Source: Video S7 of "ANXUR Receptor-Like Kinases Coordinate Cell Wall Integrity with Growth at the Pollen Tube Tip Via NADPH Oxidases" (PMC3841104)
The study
The authors grow Arabidopsis thaliana pollen tubes in vitro and use mutants, over-expression lines and live fluorescence imaging to ask how cell-surface receptor-like kinases and NADPH oxidases (enzymes that make reactive oxygen species) act in tip growth and cell wall integrity.

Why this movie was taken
It compares live pollen tubes of two genotypes, to accompany measurements of their growth over time. Top: wild type (WT). Bottom: rbohH rbohJ double mutant, lacking two NADPH oxidases expressed in pollen. Red is FM4-64, a lipophilic dye that labels the plasma membrane and is taken up by endocytosis, so it also labels internal vesicles. By the general protocol, tubes were stained for 5 min with 2 µM dye, washed and imaged by confocal microscopy. Tube tips are to the right in the first frame. Frames are 1 s apart; the printed clock runs from 0 to 83 s. Scale bar 5 µm.

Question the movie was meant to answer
How does each pollen tube behave over time, and does this differ between the two genotypes?

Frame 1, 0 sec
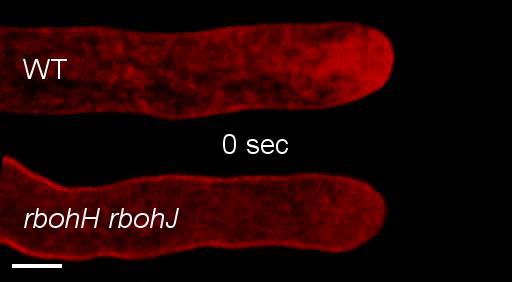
Each pollen tube is a single cell that elongates only at its apex, where secretory vesicles deliver membrane and wall pectin while turgor stretches the young, soft wall. Endocytosis retrieves surplus membrane, and actin-driven streaming in the shank brings vesicles forward and carries them away. In pollen tubes generally, a tip-focused calcium gradient, ROP GTPases and reactive oxygen species tune secretion and wall stiffness against each other. RbohH and RbohJ make superoxide on the outer side of the plasma membrane, and calcium activates them, so losing both tests whether this feedback is needed for steady, safe extension.

At the start both cells are intact, with rounded tips and continuous plasma membranes. The wild-type tube has concentrated FM4-64-labelled membrane throughout its apical dome, tapering back into a mottled shank, as expected of a vesicle pool in a tube equipped for fast secretion. The mutant has only a faint, diffuse apical signal, while its plasma membrane stands out along the flanks. It may hold fewer vesicles at the tip at this moment, either permanently or as one phase of a fluctuating cycle, or it may simply have internalised less dye. One frame cannot separate these, nor show whether either tube is growing.

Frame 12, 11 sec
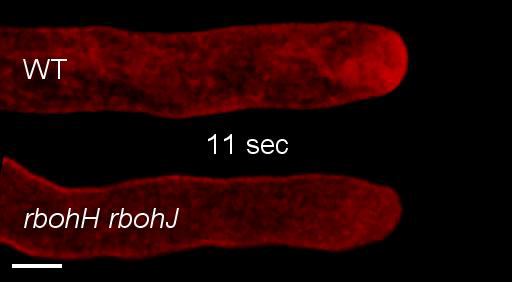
Both tubes are extending, so losing RbohH and RbohJ has not removed the basic machinery of tip growth. The wild-type apex advances about 1.3 µm at a nearly even pace (0.12 µm/s), while its flanks stay put, as expected when only the young apical wall yields. Its FM4-64-labelled pool travels with the apex and is reshaped within seconds, first trailing back into the shank, then gathering into a compact mass in the dome, probably because streaming continually delivers and withdraws vesicles.

The mutant advances slightly further, about 1.5 µm, and seems to speed up after 6 s, to roughly 0.18 µm/s. Its new apex is narrower than the tube behind, leaving slight shoulders, so yielding is probably confined to a small apical patch. The apical signal remains faint, so a dim dye pool does not mean stalled growth; weaker dye uptake remains possible. Whether this acceleration is one phase of unstable growth needs a longer record.

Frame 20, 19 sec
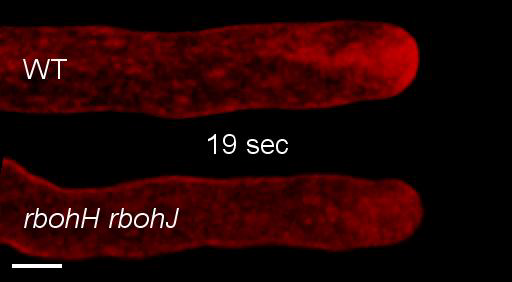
The mutant is now in a growth burst, while the wild type holds its pace. The rbohH rbohJ apex gains about 2.1 µm in 8 s and overtakes the wild type. It moves fastest until about 16 s (roughly 0.3 µm/s), then slows toward 0.2 µm/s. The earlier acceleration was therefore the onset of a surge. The shoulders of its former dome stay in place as the narrower new apex extends beyond them, so only the apical wall is yielding. Probably this wall has softened, or secretion has outpaced its stiffening, without the normal ROS feedback; one burst cannot prove instability.

FM4-64 signal in the mutant dome changes little while growth is fastest and rises modestly, in and just behind the dome, only from about 17 s as the burst slows. Vesicles or retrieved membrane therefore seem to collect after peak extension, which would fit recycling of membrane delivered during the burst. The pool remains weaker than in wild type.

The wild type adds about 1.1 µm (0.14 µm/s) with a smooth dome. Its vesicle pool lengthens into an off-centre stream reaching the shank, consistent with continued recycling, while extension stays steady.

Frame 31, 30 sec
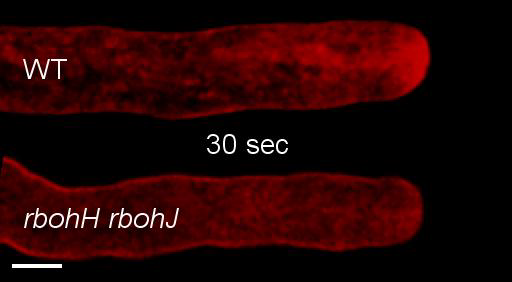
The mutant's burst has ended in a near-complete arrest. The rbohH rbohJ apex stops almost at once after 19 s and gains no measurable length by 30 s, while its tip becomes slightly blunter. Its FM4-64 signal, which had built up as the burst slowed, leaves the dome and moves rearward through the middle of the tube as one stream, from about 6 to 16 µm behind the tip between 20 and 26 s (roughly 1.6 µm/s), a speed that fits cytoplasmic streaming. Because the stall comes before this discharge, loss of vesicles seems to follow the arrest rather than cause it; reduced secretion or an apical wall stiffened past its yield point could be the brake. At 29–30 s a thin cap of FM4-64 signal begins to re-form at the motionless apex, so vesicles are probably being delivered again before any extension. The plasma membrane remains intact, so this is a pause, not rupture.

The wild type gains another 1.1 µm at about 0.10 µm/s, retaking the lead. It also sends a stream of labelled membrane back into the shank, yet keeps its apical pool filled and does not stop. Surge then stall in the mutant supports unstable growth, probably from lost ROS feedback; whether it restarts will show if this is a cycle.

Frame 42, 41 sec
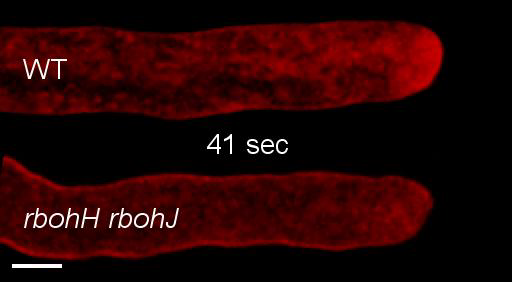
The mutant restarts, so its stall was one phase of unstable growth rather than a permanent arrest. The rbohH rbohJ apex stays still until about 33 s, then gains speed, reaching roughly 0.15 µm/s by 39–41 s and adding about 1.0 µm overall. Its blunt dome becomes a tapered, slightly off-axis point, so a small apical patch is again yielding ahead of stiffer shoulders, much as at the onset of the first burst. The thin FM4-64 cap that began to form at the resting apex keeps strengthening until 32–33 s, just before the tip moves, and signal then spreads deeper into the dome as growth resumes. Vesicle resupply therefore comes a few seconds before this restart. It may help trigger growth, by feeding new membrane and soft pectin into the apex, but the order alone does not prove cause. The cap is uneven and at first lies partly beside the emerging point. Poor damping when RbohH/RbohJ-derived ROS is missing remains a probable background for the cycle.

The wild type extends another 1.3 µm at about 0.12 µm/s with a smooth dome. Its vesicle pool keeps changing shape, ending compact in the dome, without disturbing growth; these rearrangements therefore seem to be normal recycling.

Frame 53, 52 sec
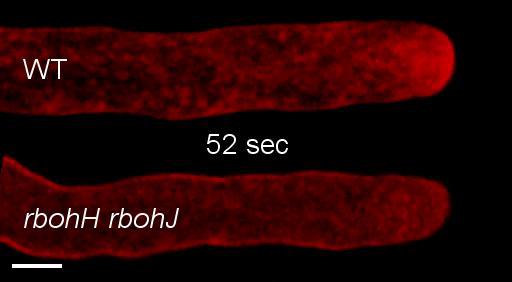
The mutant is building a second growth surge, which strengthens the case for repeated unstable growth rather than one isolated burst. The rbohH rbohJ apex gains about 1.7 µm, slowly at first (roughly 0.1 µm/s until 45 s), then at about 0.3 µm/s by 50–52 s. Its off-axis point fills out into a rounded dome, so yielding has probably spread from a small weak patch across more of the apical wall, while the flanks behind hold still.

FM4-64 signal in the mutant dome is already present and stays nearly level as its speed triples; only the zone behind the dome becomes slightly richer in granular signal from about 48 s. The surge is therefore not matched by a growing apical vesicle pool. Faster turnover through a pool of constant size, or a more yielding wall, could both explain this.

The wild type adds about 1.2 µm at a steady 0.11 µm/s. Its vesicle pool moves from a compact apical mass to a cone trailing into the shank, again without altering its pace. This fits well-damped coupling of secretion and wall stiffening, to which RbohH/RbohJ-derived ROS probably contributes.

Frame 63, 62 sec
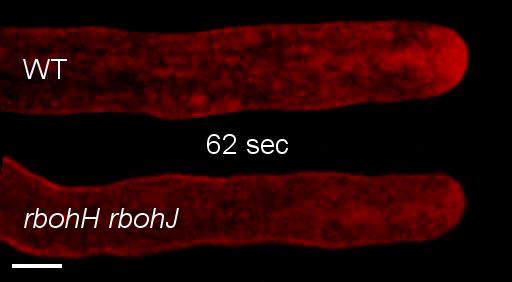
The mutant's second surge peaks and then fades, repeating the burst-then-brake sequence seen earlier. The rbohH rbohJ apex gains about 1.1 µm by 55 s (roughly 0.35 µm/s), drawing level with the wild type, then slows sharply and creeps forward only about 0.3 µm from 57 to 62 s. Its dome stays rounded and its plasma membrane intact, so this is again braking without rupture. FM4-64 signal is still modestly concentrated at the apex around 60 s, after growth has slowed, and by 62 s a diffuse patch lies behind the dome. That order supports vesicle withdrawal following the slowdown rather than causing it; apical wall stiffening, arriving late and overshooting, is a plausible brake.

The wild type adds about 1.4 µm at a steady 0.14 µm/s, while its apical pool alternates between a compact mass and a stream into the shank. Two surges about 40 s apart suggest a cycle in the mutant, though the interval rests on one tube.

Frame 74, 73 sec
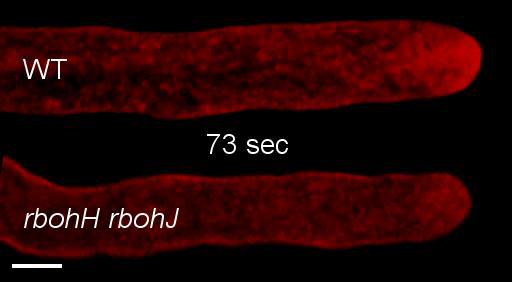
The mutant passes through a second pause and begins a third acceleration, which strengthens the case for a repeating growth cycle. The rbohH rbohJ apex gains almost nothing until about 69 s, then extends roughly 0.4 µm by 73 s (about 0.1 µm/s). Its blunt dome narrows slightly again, so yielding is probably resuming in a small apical patch. The restart comes about 35 s after the previous one, although both times are approximate and come from a single tube.

FM4-64 signal lingers behind the mutant dome and disperses into the shank while the dome itself dims, reaching its faintest at about 65–66 s. A thin apical cap is back by 67–68 s, shortly before the tip moves, and the dome is modestly filled by 71–73 s. This repeats the order of the first restart, with apical resupply a few seconds ahead of extension, though the change is smaller and the lead is only about 2 s.

The wild type adds about 1.3 µm (0.12 µm/s), quickening slightly near 68–72 s but never pausing, while its apical pool stays strong. Its lead is now about 1 µm, because this pause has cost the mutant distance. Both plasma membranes remain intact.

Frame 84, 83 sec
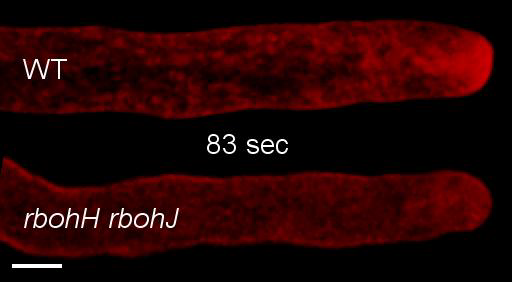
The mutant enters its third growth surge, so this tube has now repeated the burst-and-pause sequence often enough to support oscillatory growth. The rbohH rbohJ apex gains about 2.0 µm, moving at roughly 0.17 µm/s until about 78 s and then near 0.25 µm/s, drawing almost level with the wild type. Its new dome rounds out ahead of a slightly wider shank, as when a patch of apical wall yields. Modest FM4-64 signal lies in and just behind the dome and does not grow as the tip accelerates, so it still does not show whether vesicle supply drives the surge.

The wild type adds about 1.2 µm at 0.12 µm/s while its apical pool is reshaped.

Across the record both tubes gain about 10 µm, because the mutant's surges make up for its pauses. The difference here is steadiness, not mean speed. RbohH/RbohJ-derived ROS probably damps the coupling between secretion and wall yielding; other work on this double mutant likewise reports larger growth-rate oscillations and a tendency to burst (reviewed in PMC7569787). Neither tube ruptures, so this movie shows instability but not wall failure.

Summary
A pollen tube elongates when vesicles add membrane and wall material at its apex and turgor stretches the young wall; endocytosis and streaming recycle the surplus. Both tubes grew only at their tips while their flanks stayed put. The wild type advanced about 10 µm in 83 s at a nearly constant 0.12 µm/s (about 0.09–0.17 µm/s), although its FM4-64-labelled apical pool repeatedly changed between a compact mass and a stream reaching into the shank. The rbohH rbohJ tube covered a similar distance, about 10.5 µm, in pulses, its speed ranging from zero to about 0.35 µm/s. It surged from about 6 to 19 s, stopped until about 33 s, surged again to about 56 s, slowed and paused until about 69 s, then accelerated to the end. Restarts often began from a tapered or narrowed apex, which rounded out as growth quickened. Its apical FM4-64 signal stayed weaker. After each surge slowed, labelled membrane streamed from the tip region into the shank, and a thin apical cap re-formed a few seconds before the tip moved again. Both plasma membranes remained intact. Probably RbohH/RbohJ-derived ROS steadies the coupling between secretion and wall yielding, but the movie does not measure ROS, calcium or wall stiffness.

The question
The wild-type tube extends steadily; the rbohH rbohJ tube alternates bursts with near-arrests at a similar mean speed. The movie shows this difference clearly for these two cells. Between 0 and 19 s the mutant gains about 3.7 µm against 2.5 µm in wild type; between 19 and 41 s it gains only about 1 µm against 2.4 µm. The 19–30 s stall, 50–55 s surge, 62–69 s pause and 78–83 s surge show the repetition. For the genotypes the answer from this movie is partial: one tube each, under three cycles, so neither a fixed period nor a mutant-wide effect is established here. Other work reports the same pattern in this double mutant, short growth bursts followed by cessation, and also collapse (reviewed in PMC4815025). Neither tube bursts here.

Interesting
1. The mutant matches wild-type mean speed with only about 60% of its apical FM4-64 signal, yet its flank plasma membrane is stained at least as strongly. Weak labelling of the cell as a whole therefore does not explain the contrast; less dye has been internalised, or fewer labelled vesicles are held at the tip. The contrast is clear, its cause uncertain. A secretory-vesicle reporter and dye-uptake time courses, across many tubes, would separate these.

2. Two mutant membrane signals have different phases. The pool behind the dome peaks roughly 6–8 s after growth speed and is discharged during each pause, as if recycling trails extension. The thin apical cap returns before movement at both restarts, by about 4 s and 2 s. Secretion also anticipates growth acceleration in oscillating lily tubes (PMC5371762), so renewed delivery may prepare each burst. I have moderate confidence in the order and low confidence in cause, because two restarts in one faintly labelled tube are few. Cross-correlating tip speed, an exocytosis reporter and a calcium sensor would test it.

3. The mutant apex is narrow or pointed, once off-axis (41 s), at some restarts, then rounds out. A small soft wall patch may yield first and then spread. The shape change is fairly certain, the mechanism a guess. Imaging pectin with propidium iodide, alongside active-ROP reporters and micro-indentation, could test whether local softening or a shifted secretion site precedes it.

